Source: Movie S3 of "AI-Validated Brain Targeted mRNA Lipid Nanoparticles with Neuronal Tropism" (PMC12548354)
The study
The authors make mRNA-loaded lipid nanoparticles (LNPs) carrying small molecules on their surface, and test in mice, cultured cells and human brain organoids how these molecules affect delivery and expression of the mRNA.

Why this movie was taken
It is part of the work on how acetylcholine-conjugated LNPs interact with cells. HEK293 cells (HEK 293T in the methods) express AchLightG, a muscarinic M3 receptor-based sensor containing a circularly permuted GFP (green, brighter when an agonist binds). The LNPs carry mRNA encoding mCherry, shown on the "fire" colour scale; some green signal bleeds into this channel. Single-panel two-photon time-lapse, 256 × 256 pixels, at room temperature, with LNPs not removed. The printed clock runs from 0.5 to 23.0 h; 46 frames, so about 0.5 h apart (inferred). "+ Treatment" is printed on the last frame but not the first; the exact time of addition is not stated. Scale bar 50 µm.

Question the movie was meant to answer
Do the sensor and mCherry signals change over time with acetylcholine-LNPs carrying mCherry mRNA, and if so, when and in which cells?

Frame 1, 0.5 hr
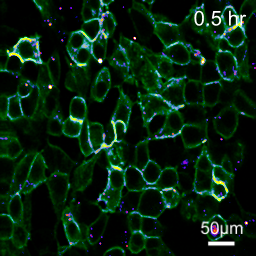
These HEK293 cells carry AchLightG, an M3 muscarinic receptor rebuilt with a circularly permuted GFP. When an agonist fits the receptor's binding pocket, its helices shift and the GFP brightens, so the sensor reports muscarinic engagement at the cell surface. The mRNA cargo tests a later step. In LNP delivery generally, cells endocytose particles, a little mRNA escapes endosomes into the cytosol, and ribosomes translate it. mCherry must then fold and mature, so it should lag receptor binding by hours, probably longer at room temperature.

At 0.5 h the cells have delivered sensor to their plasma membranes, which outline dark interiors. Expression differs widely between neighbours, and some cells also hold sensor inside, probably in secretory or endocytic compartments. The brightest contacts may combine two apposed membranes with high expression, so brightness alone does not show agonist binding; this is a reference for later change.

No cell shows convincing mCherry filling its cytoplasm, as a soluble protein would. Signal in that channel along strongly expressing membranes is probably sensor bleed-through. The scattered puncta on and between cells could be particle aggregates, autofluorescent vesicles or debris, since the LNPs are not described as labelled. One cell beside the scale label has a bright internal patch, too compact to call expression.

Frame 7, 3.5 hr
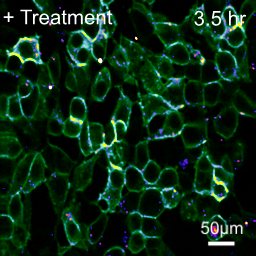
The cells have just passed from baseline into exposure: "+ Treatment" first appears at 3.5 h, so the preceding hours most likely show their resting state. Over that baseline AchLightG stayed on the same membranes, with the same strongly and weakly expressing neighbours, and its field average varied by only a few per cent. The brightest contacts therefore probably reflect expression level and paired membranes rather than binding of LNP-borne acetylcholine. At 3.5 h AchLightG rises by about a tenth, in strongly and weakly expressing cells alike. The cells have not moved or changed shape, so rounding or gathered membrane cannot explain it. Its coincidence with the label favours early receptor engagement, since agonist binding acts within seconds, but a rise this uniform could also come from an optical change when liquid was added.

This timing corrects my earlier suggestion that the puncta could be particle aggregates: they, and the compact patch beside the scale label, were there before treatment, so vesicles or debris are likelier. Small clusters rearrange while cells hold their places, consistent with vesicle traffic. No cytoplasm fills with mCherry, as expected before uptake and translation.

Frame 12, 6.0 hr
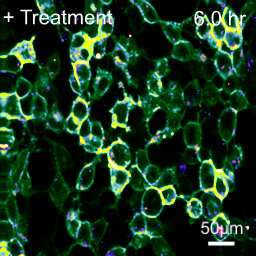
AchLightG responds in two steps. The small rise that began with the treatment label continues: by 4.0 to 4.5 h the signal is about a fifth above baseline, in strongly and weakly expressing cells that have not moved. This could well be the start of the receptor response, although its uniformity leaves an optical change possible. From 5.0 to 6.0 h a larger climb follows on many membranes, most in cells rich in sensor and least in dim spindle-shaped neighbours.

Between 4.5 and 5.0 h the layer also changes abruptly. Several cells round up or contract, gaps widen, and some stay joined by thin strands that look like retraction fibres. Outlines had shifted by less than 1 µm in the preceding four printed hours, but now shift by 2 to 3 µm per half hour. Either the cells became motile suddenly, or the first frames were taken closer together than the clock says, with a gap before 5.0 h. The second reading would shorten the true delay between treatment and the climb.

Slow particle arrival or gradual exposure of acetylcholine could stretch the climb. Rounding that gathers membrane, and a focus shift at the step, may add to it, so the rise is not purely receptor activation. The second channel brightens along the same membranes, as bleed-through would; no cytoplasm fills evenly with mCherry.

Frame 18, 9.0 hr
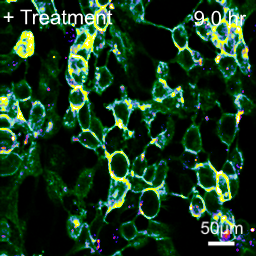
AchLightG has stopped climbing and holds near its raised level, with some cells brightening while others fade. A sustained plateau fits agonist that stays available, as expected with the LNPs left in place, but higher sensor density from cell reshaping could also contribute.

The cells are still motile. Beneath the bright central pair, the lower cell sends a long, thin process downward by about 7.0 h, then keeps a shorter tapering tail. The angular cell near the treatment label retracts its extensions and becomes compact, with signal throughout its profile; folded membrane, a view grazing its surface, or receptor internalization could each explain this. To the left of the central pair, a spindle-shaped cell loses its crisp rim and becomes diffusely dim, probably by flattening or leaving the focal plane.

Second-channel puncta gather along a few cell edges, notably at the right from 7.0 h. These could be vesicles, debris or particle-associated material. No cell shows convincing, evenly filled mCherry, so translation remains undetected.

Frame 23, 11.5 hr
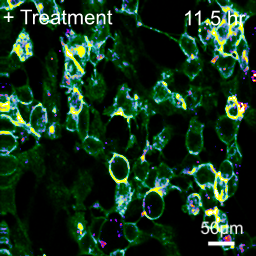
The sensor response stays above baseline but eases off its earlier peak: AchLightG dips at 10.0 h, partly recovers by 11.0 h, then slips again at 11.5 h. The change is regional. The dim, flat cells at lower left lose much of their signal while the sensor-rich cells at upper left hold theirs, so flattening and focus are likelier than loss of agonist everywhere. Continued receptor occupancy is plausible, but does not by itself show how much acetylcholine remains.

The clearest change is remodelling. In the bright column below the treatment label, rounded outlines give way to irregular cells sharing a straight contact, with a compact sensor-rich body above it by 10.5 h; folded membrane or internalized receptor could explain that body. The polygonal neighbour loses its crisp rim, probably by flattening or leaving focus. At the right, an irregular cell rounds up between 10.0 and 10.5 h beside a cluster of second-channel puncta; mitosis, stress or detachment are all possible.

Puncta also appear within the oval cell at lower centre, consistent with endosomes but not proof of LNP uptake. No cytoplasm fills evenly with mCherry, so translation remains undetected.

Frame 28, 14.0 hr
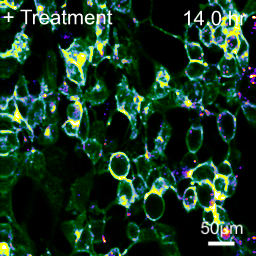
AchLightG remains raised about 10.5 h after the treatment label appeared, with no second climb, while the cells keep rearranging their contacts. Below the thin strand at upper right, two cells press together, and their shared border becomes straight and bright by 13.5 to 14.0 h. In the lower-right cluster, another cell gains a rounded, clear outline. Two apposed membranes carry more sensor per area, so such local gains need not mean more agonist binding.

The cell that rounded at the right edge stays bright at 12.0 h, then elongates, dims and is no longer distinct by 14.0 h. No daughter pair appears, which weakens mitosis as an explanation; detachment, flattening or movement out of focus fit better. Its puncta disperse.

The puncta inside the lower-centre oval cell are gone by 14.0 h, so they were mobile or briefly in plane, and uptake remains unproven. A faint second-channel haze spreads between 13.0 and 14.0 h at the tip of the lower-right cluster, where membranes carry little sensor. A cluster of vesicle-like puncta lay close to this spot before treatment, so gathering vesicles explain it as well as early mCherry does. No whole cytoplasm fills, so translation is not established.

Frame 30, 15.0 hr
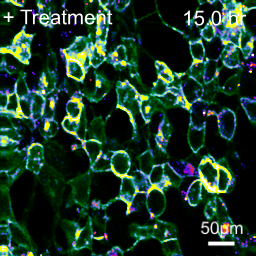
One cell now gives the first plausible sign of mRNA translation, about 11.5 h after the treatment label appeared. Beside the bright lower-right cluster, the faint second-channel haze becomes a wedge-shaped cell body with a stronger compact region by 15.0 h. Because the cell's interior has little AchLightG signal, sensor bleed-through cannot easily explain this. A delay of hours suits uptake, endosomal escape, translation and mCherry maturation. However, the compact region lies close to where puncta clustered before treatment, so autofluorescent vesicles may contribute to it; the newer, wider haze through the body is the better evidence for mCherry. Persistence and even filling would strengthen the case.

AchLightG outlines sharpen across the field between 14.5 and 15.0 h, including in previously diffuse cells. A focal-plane change probably contributes, and may also have exposed the candidate cell, so this is not clear evidence of renewed receptor activation. Within the lower-right cluster, cells reshape over the hour into a compact pair with thick, sensor-rich borders, where folded or apposed membranes probably concentrate the receptor.

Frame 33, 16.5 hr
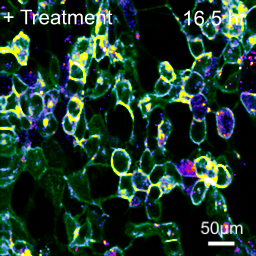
Translation now looks likely in several cells, about 12 to 13 h after the treatment label appeared. The wedge-shaped candidate persists and its signal spreads from the compact region through most of the body, which supports mCherry over a passing vesicle cluster. The oval cell above the bright lower-right cluster had a sensor rim and a sparsely speckled interior at 15.0 h; by 16.5 h second-channel signal fills it. The upper cell of the stacked pair beside it fills more weakly, and dim bodies appear near the left edge. A focus change alone fits poorly, because neighbouring interiors stay dark.

This staggered onset probably reflects differences in uptake, endosomal escape and translation. Graininess may be low photon counts, but vesicles could contribute.

AchLightG shows no matching second climb. Several cells with the strongest sensor rims remain dark inside, so sensor brightness does not predict mCherry expression here. The bright pair reshapes, concentrating sensor at its lower contact.

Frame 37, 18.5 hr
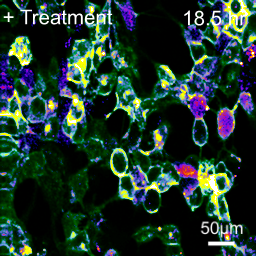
Translated mCherry is now building up in individual cells, about 13 to 15 h after the treatment label appeared. The wedge-shaped cell, the oval cell and the upper cell of the stacked pair all brighten steadily from 16.5 to 18.5 h, and their interiors fill more evenly. This is what a soluble, accumulating protein should do, and it makes a vesicle cluster or a passing focus change unlikely. The stacked pair gives an internal comparison: the lower cell keeps a clear sensor rim but stays dark inside, so delivery or translation differs even between touching neighbours. Weaker filling also appears in cells at the left edge, at the top centre and along the upper-right strand.

AchLightG shows no field-wide rise alongside this. Beside the wedge cell, the left cell of the bright pair loses its smooth rim by 17.0 h and becomes a cluster of small sensor-lined lobes that persists. Membrane blebbing under stress or early death is plausible, though ruffling is possible; nothing here ties it to mCherry.

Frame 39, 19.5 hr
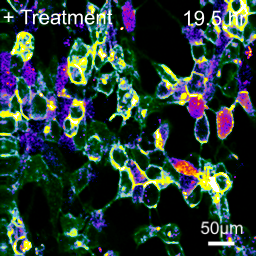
More cells are now making detectable mCherry, and early expressers keep accumulating it, about 15 to 16 h after the treatment label appeared. The wedge-shaped cell remains the brightest, and the upper cell of the stacked pair gains at least as much. The oval cell, the smaller cell tethered to it and the elongated cell at top centre also brighten. Near the left edge and beside the bright column, dim bodies fill progressively, as expected if ribosomes make the protein faster than cells lose it.

Several of these newer expressers have little or no sensor rim, whereas the oval cell has a clear one and the sensor-rimmed lower cell of the stacked pair stays dark inside. High AchLightG therefore seems neither necessary nor sufficient for delivery, although endogenous muscarinic receptors, which HEK293 cells carry (PMC13577693), could still contribute.

AchLightG rims sharpen in many cells, so a focus shift is likelier than fresh agonist binding. In the column, an irregular sensor-rich mass resolves into two ring-like profiles, while the bright lower-centre oval loses its smooth outline and presses against its neighbours. The lobed cell persists without visibly breaking up.

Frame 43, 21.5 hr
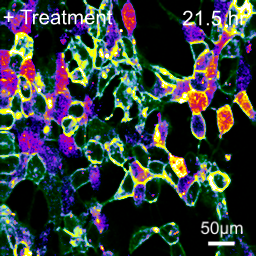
MCherry keeps accumulating and more cells join, about 16 to 18 h after the treatment label appeared. The oval cell, the tethered cell, the upper stacked cell and the top-centre cell all brighten, as do the bodies at the left edge and beside the bright column. The lower stacked cell, which I used as a non-expressing comparison, now fills weakly. It was therefore a late or low expresser, probably after slower uptake or endosomal escape. Other strongly rimmed cells, including the ring-shaped cell at lower right, still lack clear filling.

The rise is sharpest between 21.0 and 21.5 h, when dim bodies also appear at lower left, so a small focus shift may add to real synthesis.

The wedge cell shortens and rounds by 21.0 h, which may concentrate its mCherry. Beside it, the lobed cell shrinks to faint fragments by 21.5 h; death or detachment is plausible, but moving out of focus remains possible. AchLightG shows no matching field-wide rise.

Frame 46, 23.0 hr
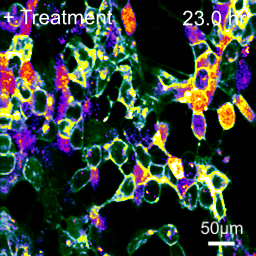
About 18 to 19.5 h after the treatment label appeared, mCherry is still accumulating in established expressers. The top-centre cell, the oval cell and its tethered neighbour, both stacked cells and the upper-right strand all brighten, so translation is still outpacing protein loss. The lower stacked cell fills further, confirming it as a late or low expresser.

The dim bodies at lower left fade between 22.0 and 23.0 h while nearby AchLightG rims sharpen. A focal shift explains this better than rapid mCherry loss. At lower right, the ring-shaped cell gains adjoining sensor-rich profiles where the lobed cell had faded, which makes my earlier suggestion of death less secure. The polygonal cell beside the bright column narrows, leaving a thin strand across the widening gap.

The movie thus shows an early sensor rise, then patchy mCherry hours later. Several strongly rimmed cells still stay dark inside, and without a control this movie cannot show that acetylcholine drove uptake.

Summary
HEK293 cells display AchLightG on their membranes, where agonist binding brightens its GFP. mCherry reports a later process: LNP uptake, mRNA escape into the cytosol, translation and protein maturation. From 0.5 to 3.0 h, sensor expression was uneven and steady to within a few per cent, and no cell was convincingly filled with mCherry. When the treatment label appeared at 3.5 h, AchLightG began a small rise, reaching about a fifth above baseline by 4.0–4.5 h in cells that had not moved. Between 4.5 and 5.0 h the layer abruptly remodelled, with cells rounding and gaps widening. AchLightG then climbed to a peak of about 1.5 times baseline at 7.0–7.5 h. It later eased but stayed raised, unevenly across the field, with fluctuations that focus and changing cell shape probably influenced. A first candidate mCherry cell emerged at 14.0–15.0 h, and several cells filled by 16.5 h. Their signal grew and became more even by 18.5 h, and more cells joined through 23.0 h. The gap between the main sensor climb and mCherry, about 9–10 h, fits uptake, translation and maturation at room temperature, although uptake and endosomal escape were not seen directly.

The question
The movie answers this partly. Both signals change. AchLightG rises slightly with the treatment label, then strongly at 5.0–7.0 h, mainly in cells already rich in sensor. Cell shape cannot explain the first step, but an optical change could; shape and perhaps focus complicate the second. The mCherry result is clearer: signal becomes plausible at 15.0 h, likely at 16.5 h and strong at 18.5–23.0 h, in a patchy subset that includes cells with and without obvious sensor rims. Many strongly rimmed cells stay dark inside. In the study's two companion movies, which last 34 min, the sensor roughly doubles in one, about 16 min after its treatment label, and does not rise in the other. The flat one is probably the untargeted LNPs, so adding particles need not brighten the sensor. Neither covers these later hours or mCherry, so this movie cannot show that acetylcholine drove delivery.

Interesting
First, mCherry expression does not follow sensor brightness; the bright top-centre cell at 23.0 h has little visible rim. Delivery may be limited by endosomal escape or cell state, or may not need AchLightG. HEK293 cells also carry native M3 receptors (PMC13577693), and atropine blocks their uptake of extracellular tau (PMC6737038), so muscarinic entry without the sensor is possible. I am fairly sure of the mismatch, not its cause. Labelled LNPs, single-cell tracking and atropine would test this.

Second, the layer remodels between 4.5 and 5.0 h, not when the label appears. Before that, outlines move less than 1 µm in four printed hours, no more than cells in a companion movie move in 16 min. The early frames may therefore be minutes apart, with a gap before 5.0 h, and the delay from treatment to the main climb would be shorter than printed. Otherwise, muscarinic signalling through endogenous receptors, LNP toxicity or the addition itself could have mobilized the cells. The change of pace is clear, its cause unknown. Acquisition timestamps, vehicle and unconjugated LNPs, with calcium and viability dyes, would separate these.

Third, compact AchLightG-rich bodies lie within several cell profiles at 15.0–18.5 h, more prominent than at 0.5 h. Prolonged agonist may drive internalization, but secretory retention, folded membrane or dying cells also fit; confidence is low. Surface-labelling the receptor, with endosome and Golgi markers and z-stacks, would test it.

